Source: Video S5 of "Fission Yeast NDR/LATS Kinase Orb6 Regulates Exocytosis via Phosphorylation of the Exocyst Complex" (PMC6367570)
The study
The authors use Schizosaccharomyces pombe carrying orb6-as2, an analog-sensitive allele that the drug 3-BrB-PP1 inhibits, to ask what Orb6 kinase activity does in polarized growth, and whether this depends on Gef1, an activator (GEF) of the polarity GTPase Cdc42.

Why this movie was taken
To follow the beta-glucan synthase subunit Bgs4, a multipass transmembrane protein needed for cell wall synthesis at sites of growth, before and after Orb6 inhibition. The only marker is mCherry-Bgs4 (labelled Bgs4-mCherry), shown in inverted grey, so darker means more signal. Four panels, left to right: orb6-as2; gef1Δ orb6-as2; then the same two genotypes with 12 mM hydroxyurea (G1/S arrest), added 1.4 h before imaging. The label "+ 3-BrB-PP1" marks frames after drug addition. Frames are maximum projections of 11 Z sections (0.7 µm steps), spinning-disk confocal, 25°C, every 4 min for 124 min. No clock or scale bar is visible in the first and last frames.

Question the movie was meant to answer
Does Bgs4 distribution change after Orb6 inhibition, where and how soon, and does this differ without Gef1 or in arrested cells?

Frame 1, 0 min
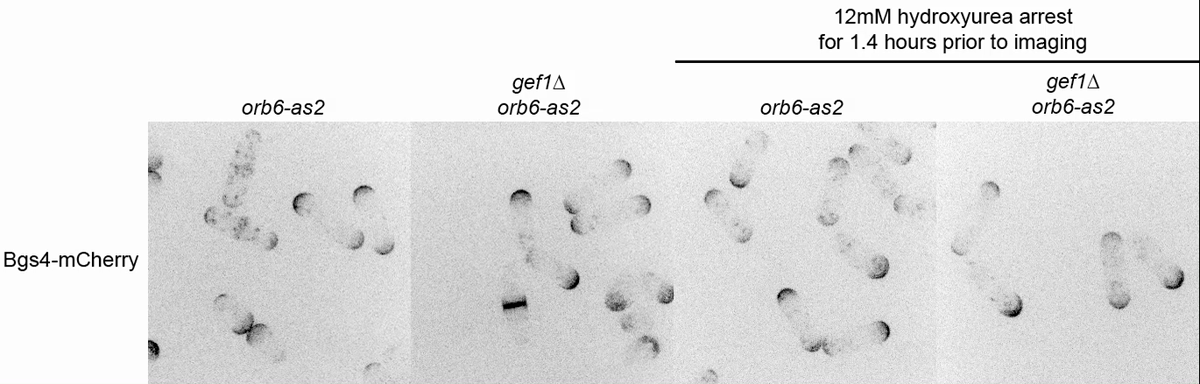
Each fission yeast rod elongates at its tips and later divides by building a septum across its middle. In other work, active Cdc42 at the tips directs actin-based delivery of secretory vesicles. These insert Bgs4, which spins β-glucan into the wall and, as a multipass protein, stays in the membrane until endocytosis retrieves it. The Bgs4 pattern therefore reflects the balance of delivery and recycling. Orb6 is known to confine Cdc42 activity to the tips, partly by keeping Gef1 off the cell sides. Inhibiting it will test whether Bgs4 stays confined too, and whether any change needs Gef1. Hydroxyurea blocks DNA replication, holding cells in interphase so that normal relocation of Bgs4 to the septum does not confuse the result.

No drug label is present, so Orb6 should still be active, and polarity is intact in all four panels: mCherry-Bgs4 forms caps at the cell ends, with little along the sides. Many cells load one end more heavily, probably the faster-growing one. One gef1Δ cell has a dense Bgs4 band across its middle, so septum synthesis proceeds without Gef1. Two orb6-as2 cells carry scattered puncta instead of strong caps, probably internal compartments or vesicles, perhaps around a cell-cycle transition. The arrested panels show no clear septum, consistent with the block.

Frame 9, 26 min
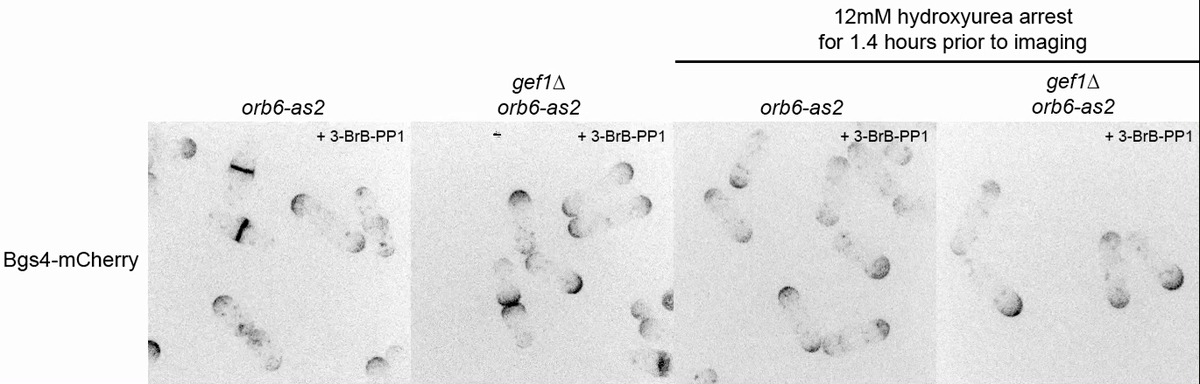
The dividing cells have moved Bgs4 from their tips to the division site, where it builds the septum. The two punctate orb6-as2 cells now carry dense bands across their middles and almost bare tips, which supports the earlier guess of a cell-cycle transition. A third orb6-as2 cell, capped at both ends before the drug, has lost both caps and become punctate, so it may be entering the same sequence. The banded gef1Δ cell has become two rounded daughters with Bgs4 on their new ends, and another gef1Δ cell is loading its middle. In the recently divided orb6-as2 pair, Bgs4 has thinned to puncta at the abutting new ends and strengthened at an old end, probably as growth resumes there.

These steps probably took tens of minutes. The pre-drug view is a single held picture, so they probably span an unrecorded gap around drug addition, and the exact drug exposure at this moment is uncertain.

Arrested cells form no septa and keep their caps in both genotypes, with the strong ones thinner by at most about a quarter. Orb6 inhibition has therefore not yet visibly broken tip confinement in interphase.

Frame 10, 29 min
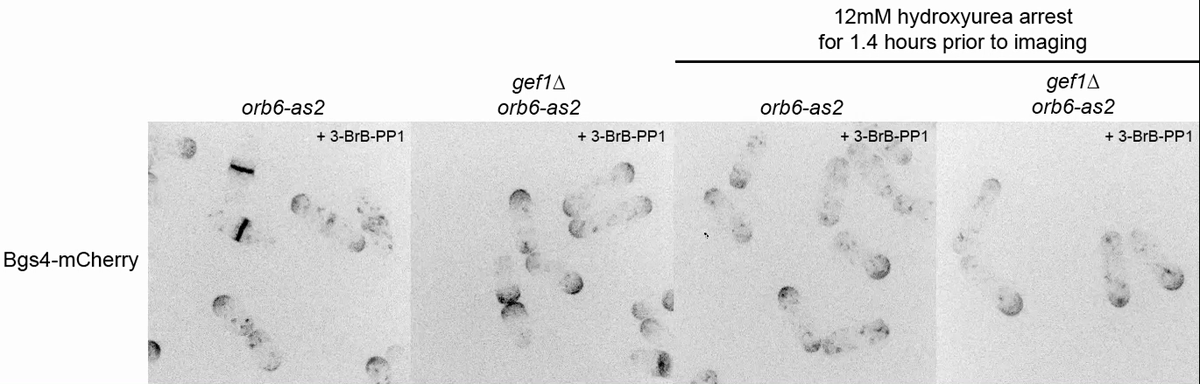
Bgs4 caps begin to fail in arrested cells of both genotypes. One arrested orb6-as2 cap loses about a quarter of its remaining density in a single interval and breaks into patches along the cell. The two densest arrested gef1Δ caps lose about 40% and 30% in the same interval, with the first spots behind the tips. Early cap loss therefore shows no visible requirement for Gef1. Arrested cells are not heading for septation, and their caps were intact in hydroxyurea before the drug, so Orb6 inhibition is the likely trigger. In a companion recording, caps keep most of their density through a longer series when actin is depolymerized, which argues for actin-dependent removal, probably endocytosis, rather than bleaching.

The unarrested cells are harder to read. One orb6-as2 rod has a thinner main cap and a cluster of puncta near its middle, and its neighbour has lost its caps and carries patches around its middle. Puncta preceded septation in two cells earlier, so both may be preparing to divide. Unarrested gef1Δ caps have thinned less. Projection cannot distinguish side membrane from internal vesicles.

The two orb6-as2 septa remain heavily loaded.

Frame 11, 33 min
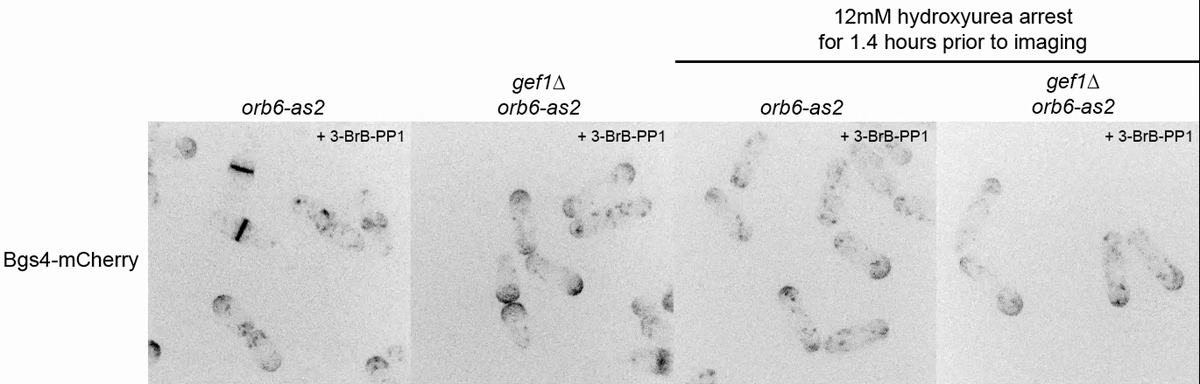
One unarrested orb6-as2 rod has dismantled both Bgs4 caps over two intervals: its ends now hold only faint signal and a spot, while dense patches and puncta crowd its middle. Loss this fast probably reflects endocytic retrieval outpacing delivery at the tips. Relocation for division is the likelier cause here, because the two septating cells passed through a similar stage and the neighbouring cell's patches are now drawing into a rough band across its middle. The mid-cluster farther along this panel lies at the abutting new ends of the recently divided pair, so it is not spread along one cell's side.

Arrested cells give the cleaner view. The orb6-as2 cell that lost its cap now holds as much Bgs4 in its middle as at its ends, without a septum. The two strongest arrested gef1Δ caps are down to about half, with puncta along the cells, while a third keeps its caps. The response thus starts together, and unevenly, with or without Gef1. An unarrested gef1Δ rod has also become punctate, perhaps before division.

The two loaded septa barely change. In other work, Orb6 activity falls during mitosis and the septation network suppresses it (PMC3224761), so their insensitivity is expected.

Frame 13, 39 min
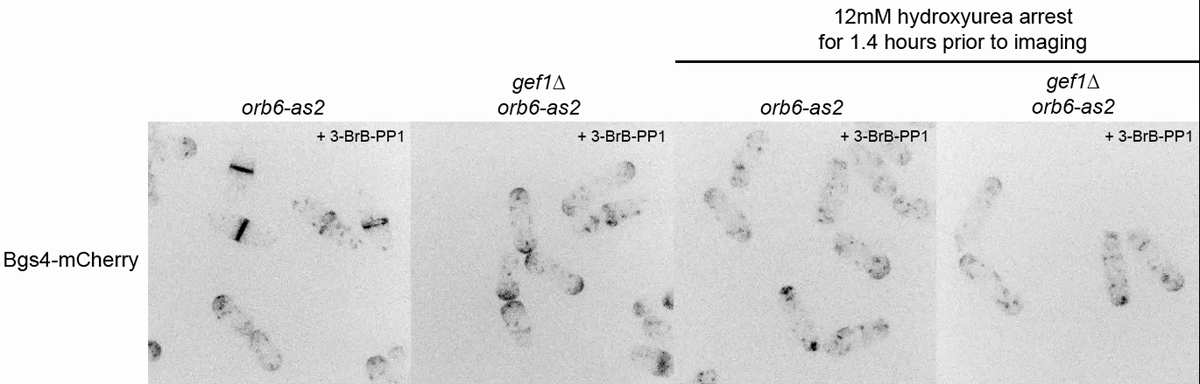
One unarrested orb6-as2 cell has gathered Bgs4 from mid-cell patches into a ring, seen as a tilted loop that then strengthens. So division-site targeting still works with Orb6 inhibited, and mid-cell puncta can indeed precede septation. The neighbouring rod's puncta scatter and then regroup near its middle, so it is probably following the same path. A gef1Δ rod likewise condenses its puncta near mid-cell, so its earlier off-tip signal may be cell-cycle relocation.

The arrested cells are therefore the better test. Several orb6-as2 cells there fragment into patches and one broad cap weakens, although another cell keeps both ends loaded and concentrates Bgs4 into compact tip spots. The arrested gef1Δ cell with the densest cap has lost nearly two thirds of it and now holds about as much Bgs4 at its opposite end. Its neighbour drops by about half and gains side puncta, while a third keeps one end loaded. Both genotypes therefore contain cells that lose their caps and cells that resist, so cap loss does not visibly depend on Gef1. The companion actin-depolymerized caps make bleaching an unlikely main cause.

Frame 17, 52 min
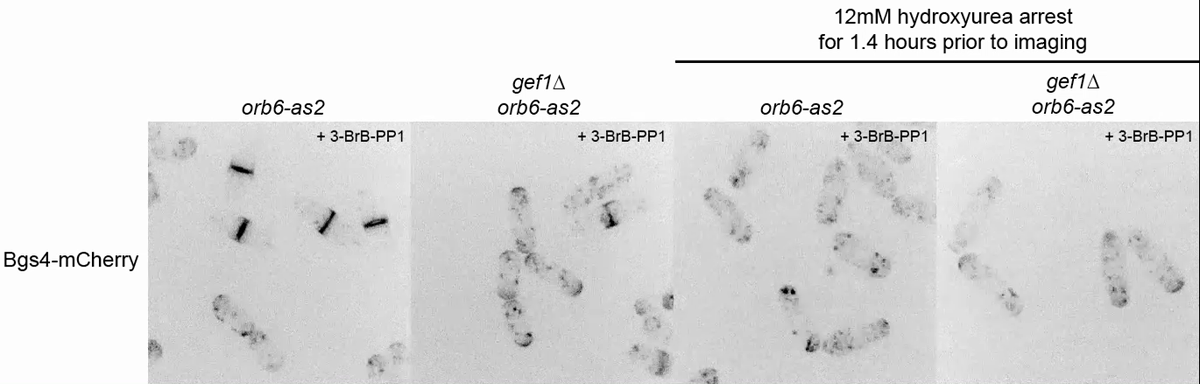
Unarrested cells carry Bgs4 through ring and septum stages while the arrested cells keep reshuffling it. The tilted orb6-as2 loop closes into a dense band, probably as the contractile ring narrows and septum wall fills in behind it. Its neighbour, whose caps vanished earlier, lines up its mid-cell puncta by 42 min and carries a dense bar by 49 min, so that rapid cap loss was division relocation. The gef1Δ rod gathers its puncta into a band by about 46 min, then strengthens it mostly on one side. Bgs4 targeting to the division site thus needs neither Gef1 nor full Orb6 activity.

In arrested orb6-as2 cells, one broad cap breaks into a few dense clusters, and the brightest tip rearranges its clusters from frame to frame. Others carry shifting patches along their lengths without septating. Delivery sites are probably unstable, although internal vesicles could contribute.

Gef1 loss does not protect the caps: one unarrested cell's tip cap becomes puncta, and arrested gef1Δ cells also have patches along their lengths. An unarrested gef1Δ daughter shifts Bgs4 from its abutting new end to its far, old end, more likely post-division growth resumption. That end can therefore still gather Bgs4 during Orb6 inhibition.

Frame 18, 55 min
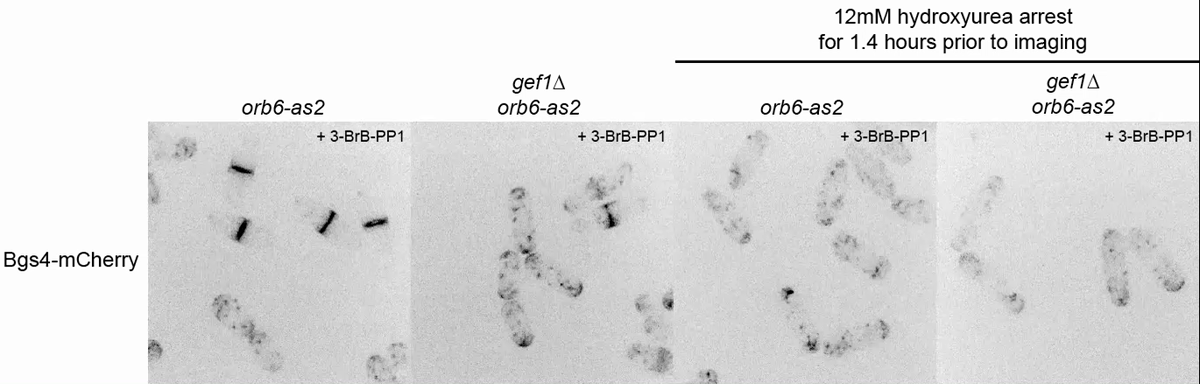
Bgs4 clusters in the arrested orb6-as2 cells keep turning over within one imaging interval, without rebuilding broad caps. The widest cell loses its densest spots at both ends and is left with smaller puncta, while the brightest tip merges two clusters into one off-centre patch. Another cell's compact spot becomes a fainter, short streak near its end. Such rapid change suggests that delivery sites are short-lived and that endocytosis soon clears them. Misplaced Cdc42 activity is one possible cause, but in companion recordings a reporter of active Cdc42 stays or returns mostly at the tips after Orb6 inhibition, while exocyst subunits, which tether secretory vesicles, largely leave them. Poor vesicle tethering is therefore at least as likely. Clusters moving out of the imaged depth, or internal vesicles, could add to the flicker.

Arrested gef1Δ cells are also patchy. One of the paired rods is still denser at its far end, but the other now has almost as much Bgs4 along its middle as at its tips. This gives no clear sign of protection without Gef1.

The orb6-as2 septa stay loaded, and the gef1Δ division band becomes a tighter bar, so Bgs4 appears more stably held at division sites than at interphase tips.

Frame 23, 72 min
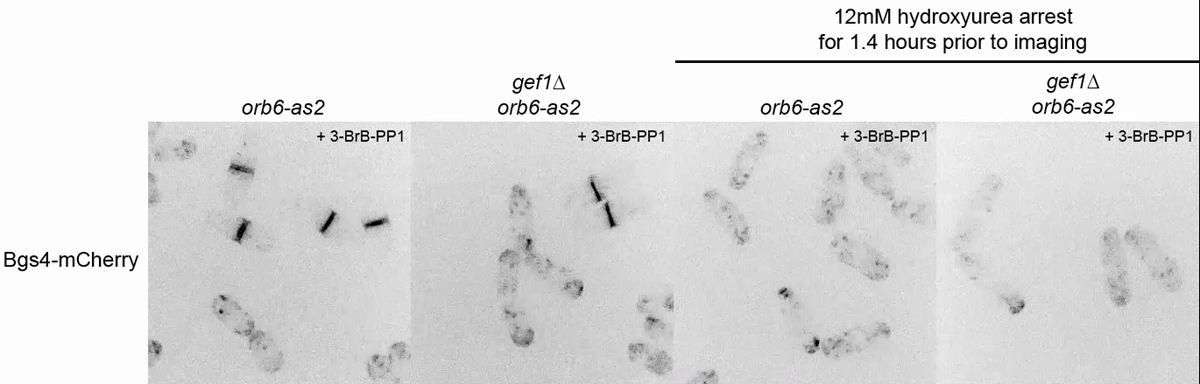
A second gef1Δ cell commits Bgs4 to division beside its septating neighbour. Its mid-cell patches stay loose until 62 min, line up into an uneven band by 65 min and become a dense bar by 69 min, while the neighbour's lopsided band fills in evenly. The slow gathering followed by rapid loading probably reflects vesicles converging on the contractile ring, again without Gef1.

In orb6-as2, the upper of the two oldest septa starts to weaken at about 65 min and has lost about a quarter of its peak by 72 min, and the other also widens slightly. Their daughters are probably starting to separate, with Bgs4 now on two new end membranes and being retrieved. The two younger septa stay dense.

Arrested orb6-as2 cells still form and lose small clusters, though one keeps both ends loaded. In arrested gef1Δ cells the pattern changes more. The cell whose strong cap collapsed has rebuilt a compact, weaker one at the same end since about 65 min. One of the paired rods has lost its original dense end, and its opposite end is now slightly denser, while the other rod is diffuse. Cap position is thus unstable without Gef1 too. Unarrested gef1Δ caps also fluctuate, one broad cap weakening late.

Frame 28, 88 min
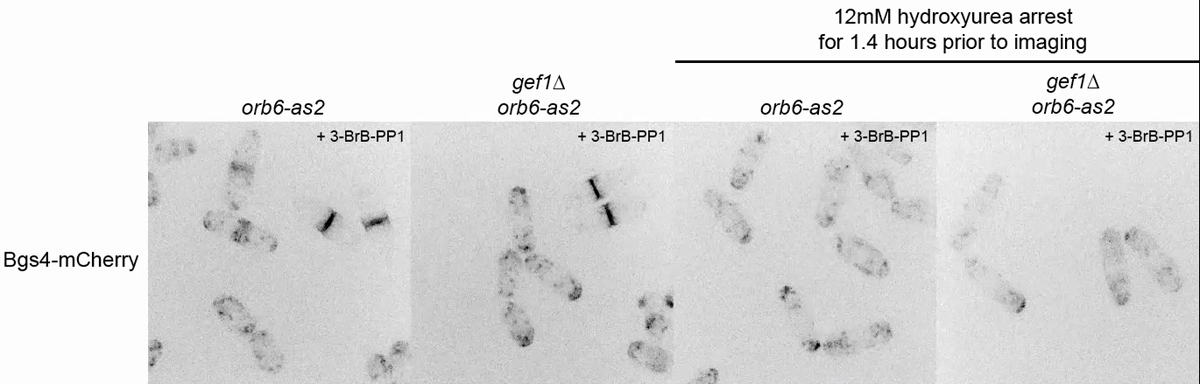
The older orb6-as2 dividers are finishing septation and sending Bgs4 back to growth sites. In the lower divider, the dense bar fades and resolves into two close lines from about 75 min, supporting my reading of two new end membranes, although the daughters still abut. From 78 min, puncta appear at its old ends, and by 88 min both daughters carry signal around those ends and along their sides, with old-end density up about threefold. Septal loss and peripheral gain together favour retrieval and renewed delivery over bleaching. The return is patchy but centred on the old ends, so Orb6-inhibited daughters can still direct some Bgs4 there. The upper divider fades similarly, with weaker return, mainly at one old end.

Among the younger orb6-as2 septa, the first to form has begun to weaken by 88 min, while the later one and both gef1Δ bars remain dense, so this release follows septum age.

In an arrested orb6-as2 cell, the brightest tip strengthens around 78–82 min, then breaks into weaker clusters, yet both its ends stay loaded. The rebuilt arrested gef1Δ cap fluctuates at its end, and one paired rod remains denser at the end opposite its original cap. Tip bias thus survives in some cells of each genotype.

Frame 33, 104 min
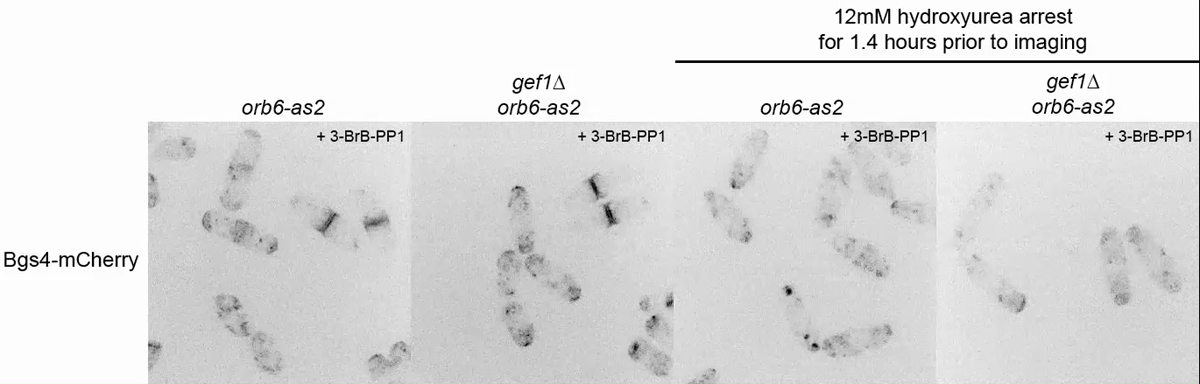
The younger dividers are now following the older ones, which strengthens the link between Bgs4 release and septum age. The earlier-formed of the two younger orb6-as2 septa has been weakening since about 88 min, and the later one loses its crisp density from about 98 min as faint Bgs4 appears in the adjoining daughters. In gef1Δ, both bars lose a little density by 104 min, and the older one already resolves into two lines, so Gef1 is not obviously required for this step. The older orb6-as2 dividers have lost most of their mid-cell signal while Bgs4 keeps building at their old ends. Retrieval from the new ends therefore goes with renewed loading of old growth zones, even though patches remain along the sides.

Arrested cells show no clean split by genotype. One orb6-as2 cell condenses Bgs4 into a compact spot at one tip and keeps shifting clusters at the other, holding both ends loaded throughout. The arrested gef1Δ cell has a broader cap at one end, though rebuilt after an earlier collapse, and a spot near its opposite end lasts only about one frame. Of the paired rods, one is nearly even along its length and the other is slightly denser at the end opposite its original cap.

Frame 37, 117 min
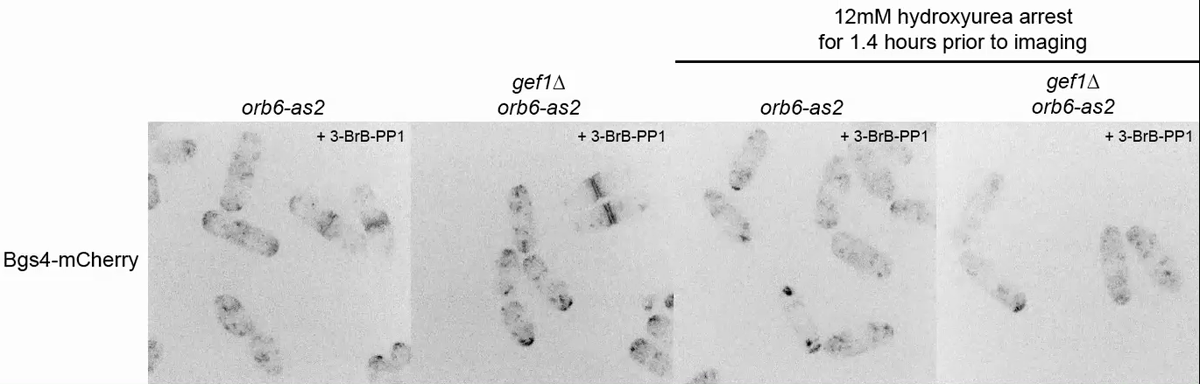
Both gef1Δ septa have reached the two-membrane stage, so late septation proceeds without Gef1 even while Orb6 is inhibited. The older bar, already double by 104 min, is joined by the younger from about 108 min: each becomes two parallel lines, probably Bgs4 on the facing plasma membranes of the two daughters, separated by completed septum wall. The lines fade only gradually, and by 117 min faint puncta appear in the adjoining daughters, suggesting that retrieval and redelivery are beginning. The younger orb6-as2 septa fade and broaden further as their daughters gain patches.

The older orb6-as2 dividers now rebuild caps. Both old ends of the lower one and one old end of the upper one carry broad Bgs4 zones, about as dense as at those ends before division, although the caps are not crisp. Orb6-inhibited cells can therefore re-establish a growth-zone pattern after septation with Gef1 present.

Two unarrested gef1Δ cells also gather Bgs4 into denser spots at one end from 108 min, and the arrested gef1Δ cap tightens. One arrested orb6-as2 cell keeps compact spots at both tips. Tip targeting thus survives or returns in both genotypes, while many other interphase cells remain patchy.

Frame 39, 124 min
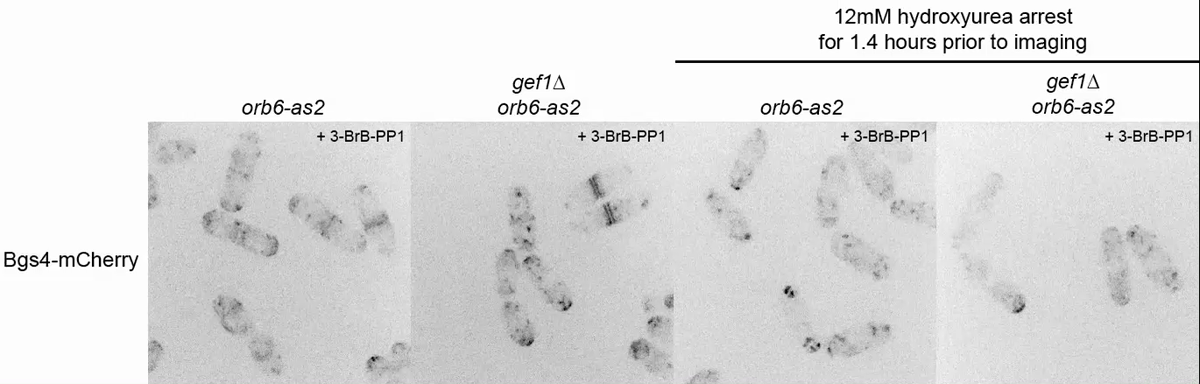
The arrested gef1Δ cell keeps one growth zone in place while reshuffling Bgs4 inside it: compact tip spots become a thin crescent at 121 min and then spots again, at the same end. The zone therefore probably persists over these frames while individual delivery and retrieval sites turn over. In arrested orb6-as2, the cell with two loaded tips does the same, with clusters that split, merge or scatter into small puncta at each end, and its neighbours remain mostly patchy. The paired gef1Δ rods are patchy too.

Of the two unarrested gef1Δ caps, one has weakened slightly and the other partly breaks into spots while losing little density. Tip bias is not clearly better preserved without Gef1.

The older orb6-as2 dividers hold the caps they rebuilt at their old ends, and one of the younger dividers is now loading an old end as its septum keeps losing Bgs4. Recovery of old-end Bgs4 thus follows septum release from cell to cell, despite Orb6 inhibition. In gef1Δ, the paired septal lines remain but are fading, so release there is still incomplete as the movie ends.

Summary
In fission yeast, polarized delivery and endocytic retrieval keep Bgs4 where wall is being built. Before the drug, Bgs4 caps the tips of interphase cells and forms a band in a dividing gef1Δ cell (0 min). By 26 min, the first drug frame, arrested caps are still largely intact. At 29–33 min, one or two intervals later, caps break into patches and puncta in arrested cells of both genotypes: the two strongest gef1Δ caps fall by about half. Cells then keep forming short-lived clusters. Some cells resist, including an arrested orb6-as2 cell with both tips loaded to 124 min, and one arrested gef1Δ cap collapses by 39 min and returns at the same end by about 72 min.

Division proceeds throughout. Mid-cell puncta condense into septal bands at 33–52 min in orb6-as2, and at 39–69 min in gef1Δ. These bands stay dense while tips reshuffle. The older orb6-as2 septa release Bgs4 from about 65–75 min and the younger from about 88 and 98 min. The gef1Δ bars resolve into paired lines by 104 and 108 min. Daughters of the older orb6-as2 dividers then rebuild diffuse caps at their old ends (88–124 min).

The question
Yes for the change, with little sign of a Gef1 effect. Interphase Bgs4 goes from tip caps to unstable clusters and side patches within one or two intervals of the first drug frame, nominally 4–8 min. The unrecorded gap before that frame leaves total drug exposure uncertain. In unarrested orb6-as2 cells, the early cap losses were mostly relocation before septation, but arrested cells show loss without septa (33, 55, 88 and 124 min). Without Gef1, caps fail as soon and about as far, and one arrested rod shifts its bias to the opposite end. In other work, gef1 deletion also fails to rescue growth when Orb6 is inhibited (PMC5011436). Few cells are shown, with no drug-treated orb6+ panel here. Bleaching is an unlikely main cause, because a companion recording with actin depolymerized keeps most cap signal.

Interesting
1. Septal Bgs4 stays dense for tens of minutes while interphase tips fragment, then leaves older septa first. The septum may anchor Bgs4 or limit its endocytosis, and separation may permit release. I am confident of the order, not the mechanism; the septa are near display saturation, so small early losses would be hidden. FRAP at septa and tips, plus acute endocytosis inhibition, would test it.

2. A growth zone can lose its cap and regain it at the same end, as in the arrested gef1Δ cell, and orb6-as2 daughters reload old ends after septation despite the drug. A tip landmark may outlast Bgs4 itself. Moderately sure of the pattern in few cells. Imaging Tea1 or Tea4 with Bgs4, and refreshing the drug to exclude recovery of Orb6, would test this.

3. Caps fragment without Gef1. In companion recordings, active Cdc42 stays or returns mostly at tips while exocyst subunits leave them, so failed vesicle tethering could let endocytosis win; Sts5, another Orb6 target, may also contribute. This is a guess. Imaging Bgs4 with an exocyst subunit and a CRIB reporter for active Cdc42, and repeating in sts5Δ and drug-treated orb6+ cells, would separate these.

